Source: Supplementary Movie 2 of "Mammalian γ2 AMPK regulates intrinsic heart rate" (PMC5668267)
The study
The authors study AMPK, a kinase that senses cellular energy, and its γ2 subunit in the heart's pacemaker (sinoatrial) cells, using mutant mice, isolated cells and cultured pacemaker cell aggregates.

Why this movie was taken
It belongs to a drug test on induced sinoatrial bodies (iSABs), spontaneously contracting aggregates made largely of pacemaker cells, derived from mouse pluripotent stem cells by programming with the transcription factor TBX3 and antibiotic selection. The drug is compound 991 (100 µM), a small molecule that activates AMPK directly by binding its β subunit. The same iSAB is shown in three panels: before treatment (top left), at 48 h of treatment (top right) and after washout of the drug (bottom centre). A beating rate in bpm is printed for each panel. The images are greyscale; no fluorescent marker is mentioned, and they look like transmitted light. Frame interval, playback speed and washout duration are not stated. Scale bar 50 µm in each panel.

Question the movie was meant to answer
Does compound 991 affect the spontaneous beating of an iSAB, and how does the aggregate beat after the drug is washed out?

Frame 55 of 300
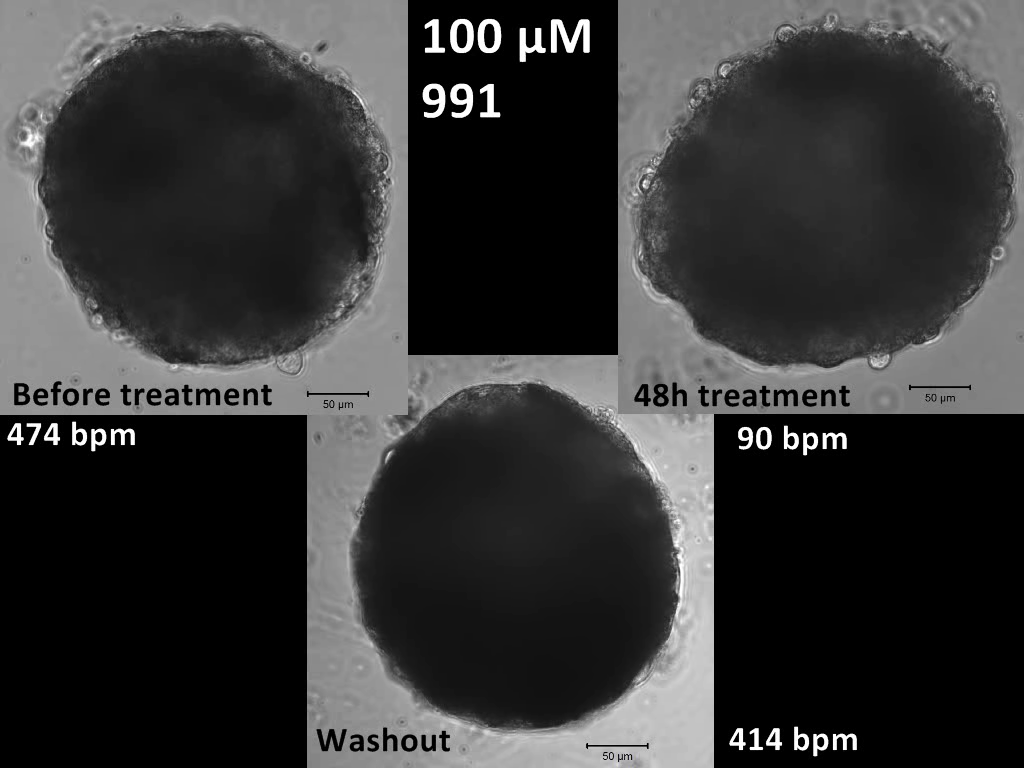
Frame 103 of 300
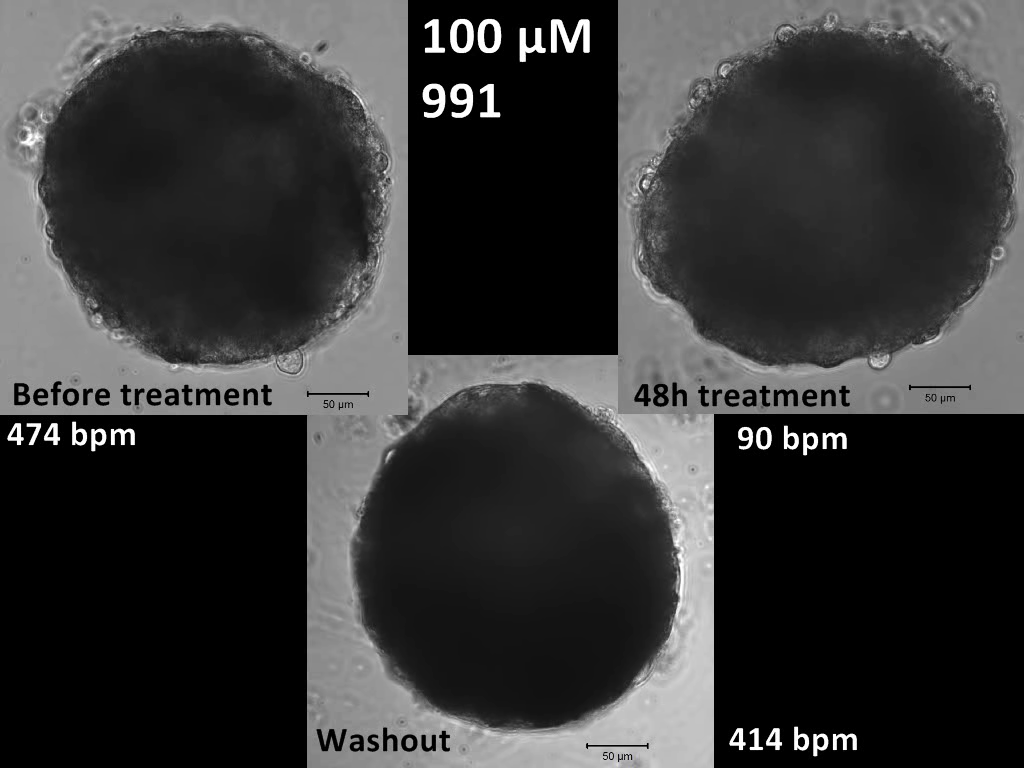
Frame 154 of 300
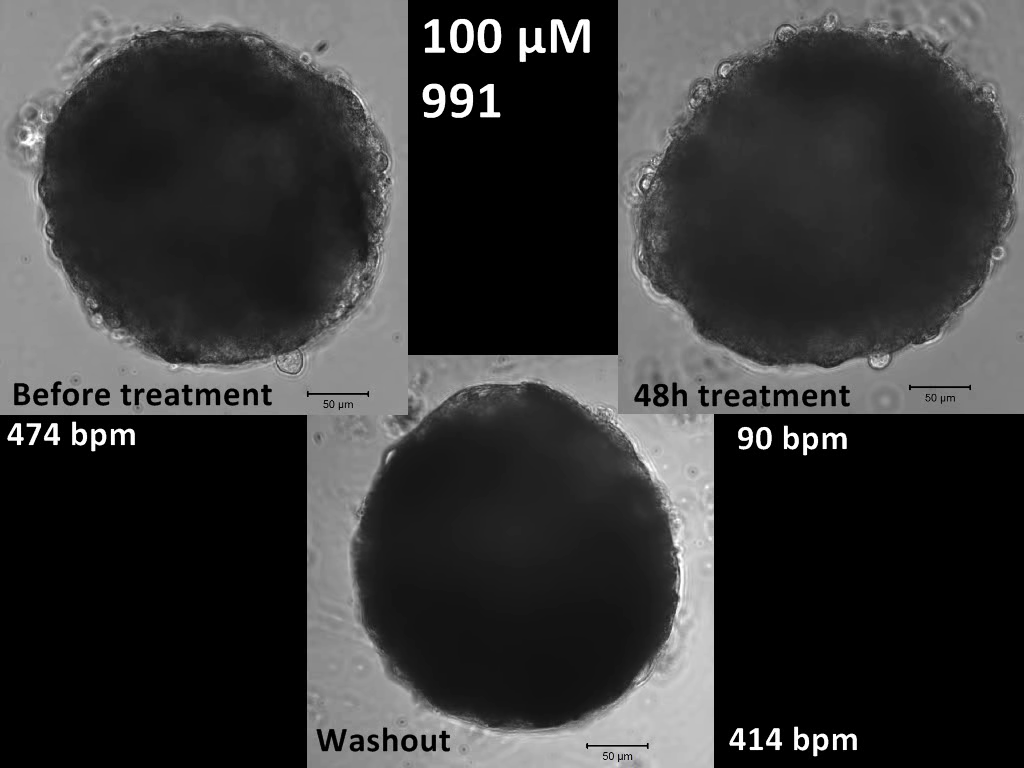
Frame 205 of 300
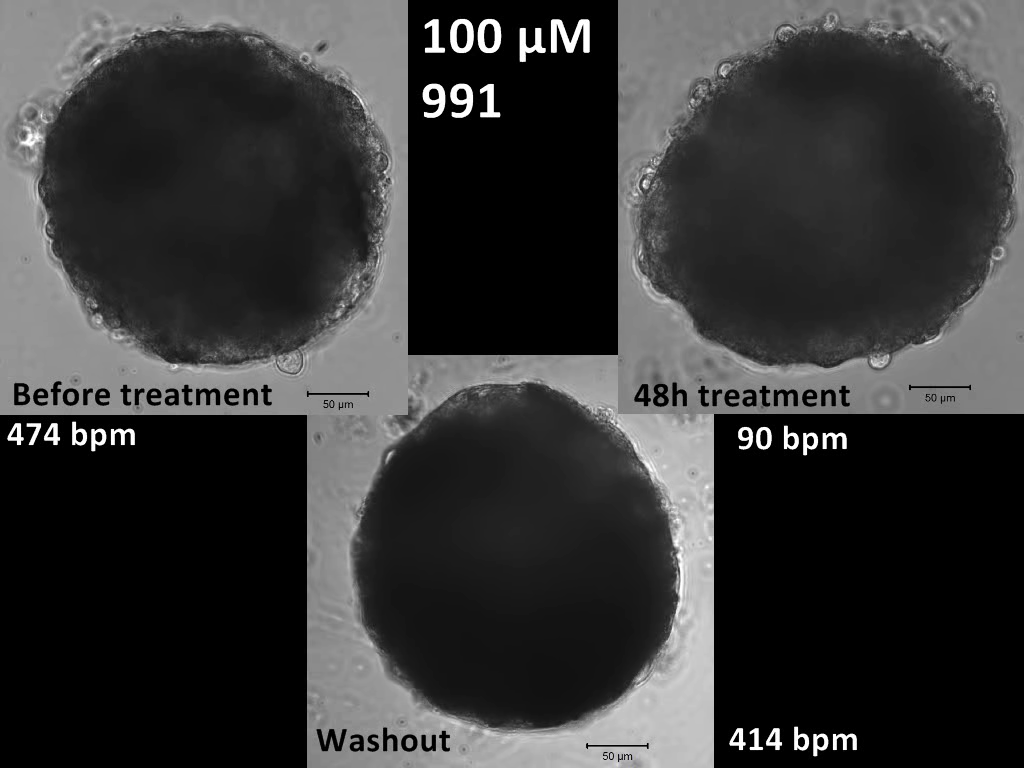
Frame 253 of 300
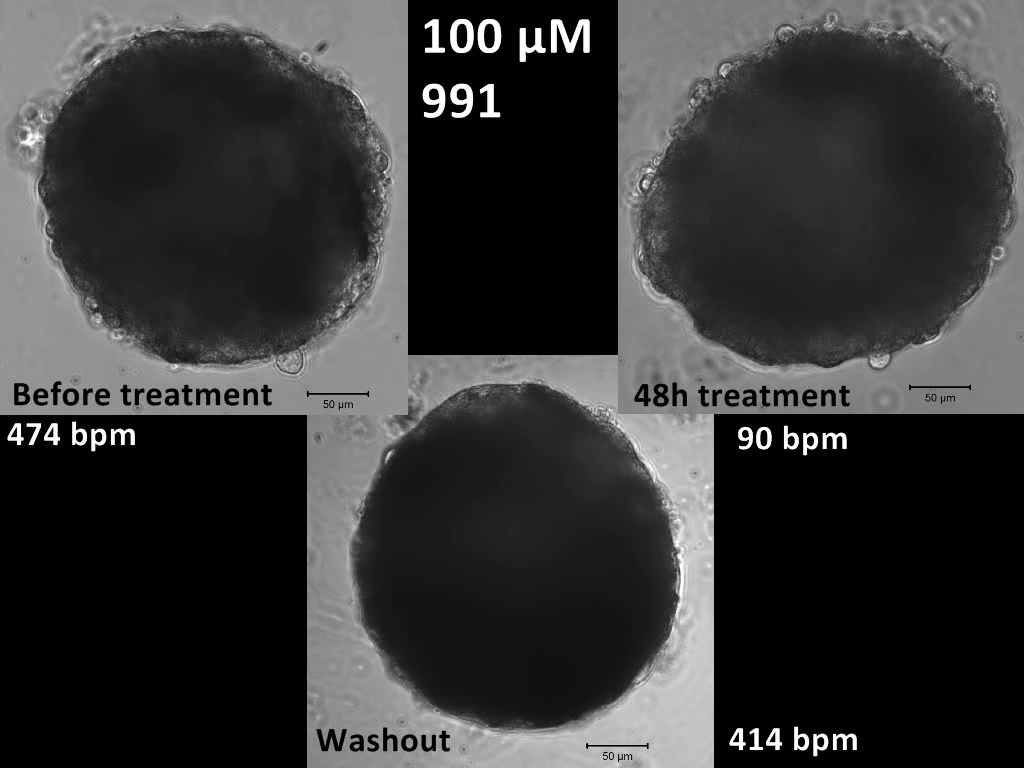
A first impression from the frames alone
The slowing is larger than loss of funny current alone would usually be expected to cause. Frames: 16 treated twitches against about 82 untreated cycles in the same 300 frames, so the rate falls to about 19%. Known: blocking or deleting HCN channels in adult mouse pacemaker tissue usually slows the rhythm more modestly, or produces pauses, because the calcium clock and other currents continue. Inference: fewer HCN4 channels may not be enough, and 991 may also weaken calcium cycling or open an outward conductance. Alternatively, stem-cell-derived pacemaker cells may rely on funny current unusually heavily. Cooling is a weak alternative, because it should slow the twitch strongly too, and the twitch lengthens only moderately.

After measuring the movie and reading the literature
Drug slowed one pacemaker cluster about fivefold
One cluster of mouse pacemaker cells beat about five times more slowly after two days on a high dose of an AMPK-activating drug and mostly recovered after washout, but nothing in the movie or paper tests which pacemaker mechanism, or whether AMPK alone, caused the depth of the slowing.

What is untested comes first: no HCN blocker, voltage recording, calcium imaging or AMPK-deficient control in 991-treated iSABs was found in the paper, and none can be run from the movie. The cause of the depth of slowing is therefore open.

What is seen: in 1 of 1 aggregate, the untreated rim oscillates 82.2 times in 300 frames, makes 16 regular twitches after 48 h of 991, and 71.5 after washout. The treated rate is 19.3% of baseline, matching the printed 90/474 bpm, on a common playback clock. Two points count against the first reader: the untreated beat is sampled so sparsely that an alias at 118 cycles fits equally well (it would only deepen the slowing), and the claimed twitch lengthening is unresolved, so it cannot argue against cooling.

Is this more than funny-current loss would cause? For this aggregate, yes relative to mouse sinoatrial tissue: HCN block leaves about 49% or 65% of rate. But the movie shows a strong responder. Read by eye from Fig. 5, 100 µM leaves about 31% and vehicle 81%, a drug effect near 0.38. The one AICAR aggregate falls to 0.36, and ivabradine takes HCN4-overexpressing stem-cell cardiomyocytes to 36%. At group level funny-current loss alone is not clearly excluded.

The source paper does not propose funny current alone. In R299Q pacemaker cells it shows halved If conductance, less HCN4 and more than 50% weaker local calcium release, and names both mechanisms in the Discussion. The first reader's idea is thus largely the paper's own, shown in another preparation.

Checking the dose response changed my weighting. Between 5 and 25 µM, 991 plateaus at about 72% of vehicle rate; only 100 µM goes much further. Delivering R299Q γ2 to mouse pacemaker cells leaves 66%, and 5 µM 991 already maximises ACC phosphorylation in muscle. The extra step at 100 µM could reflect another target (991 blocks TASK-3 without AMPK), or β2 complexes and deep cells that need more drug. Against a pure side effect, AICAR slows iSABs in a graded way to about 18%, and both effects reverse.

Verdict: slowing confirmed in one aggregate and already plotted by the authors; 'more than funny current' is reasonable for that aggregate, weak for the group; mechanism untested (AMPK on several clocks 45%, extra action at high dose 30%, heavy reliance on If 20%).

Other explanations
1) Extra, AMPK-independent action of 100 µM 991 on top of an AMPK effect (about 30%). For: plateau then step in Fig. 5c,e; 991 blocks hTASK-3 without AMPK at 10-30 µM; reported toxic in vivo (abstract). Against: full group washout; AICAR, chemically different, gives graded slowing to about 18% at 2 mM, though AICAR has its own off-targets; losing a background K current would not obviously slow pacing (inference). On-target escapes remain: 991 is about 10-fold β1-selective, so β2 complexes or cells deep in the aggregate may need more drug; RAPTOR and γ1-complex activity rise beyond 5 µM in muscle.
2) iSABs rely unusually on If, so HCN loss alone suffices (about 20%). For: 30 µM ivabradine takes HCN4-overexpressing mouse ES cardiomyocytes from 105 to 37.5 bpm, 36%; AICAR lowers If and HCN4 membrane density. Against: still above 19%; that dose may not be selective (established knowledge); untested in iSABs.
3) Cooling, drift, playback, culture time or ratio exit block (about 5% together). Playback is excluded; vehicle falls only to about 81%. Temperature and filming conditions for iSABs were not found. Twitch width cannot exclude cooling. Regular 16-beat rhythm argues against dropped beats but cannot exclude fixed-ratio block without voltage.

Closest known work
Nearest: PMC5668267 (source, opened). Same slowing plotted; multi-mechanism explanation shown in R299Q mouse SA cells. Left as new: only the comparison of effect size with If block, and the remark that 100 µM exceeds the plateau and the genetic effect; both are inferences.
Others opened in passages: PMC12880560 (26, 32), AICAR lowers If, AMPK phosphorylates HCN4 Ser1157; supports the If arm, not iSABs. PMC4760437 (13), ZD7288 leaves 49% of mouse atrial rate. PMC10051777 (28), If plus second-current block is synergistic in mouse SAN. PMC4575154 (27), ivabradine in HCN4-overexpressing mouse ES cardiomyocytes. PMC7619620 (33), 991 blocks hTASK-3 without AMPK. PMC5241553 (39), 991 dose responses in muscle and hepatocytes; selective at 1 µM on 139 kinases 'at least in vitro', which counts against off-target kinases but says nothing about 100 µM. PMC4786776 (34), 991 lowers cAMP via AMPK-PDE4B in hepatocytes.
Abstract only: PMC12433517 (29), 991 toxicity in vivo.

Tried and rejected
Playback mismatch: rejected (35). Missed small beats: none seen in the folded signal (18). Telling 82 from 118 cycles by waveform: failed (18). Dark-area measure: too noisy (12). Twitch width as thermometer: not resolved (18). Reports of HCN block in iSABs: the original iSAB papers did not appear in four searches (10, 14, 20, 21), so open. My earlier 65% for a purely AMPK multi-clock cause was lowered to 45% after enlarging Fig. 5 and opening Fig. 6 and the 991 dose paper (36, 39, 40).

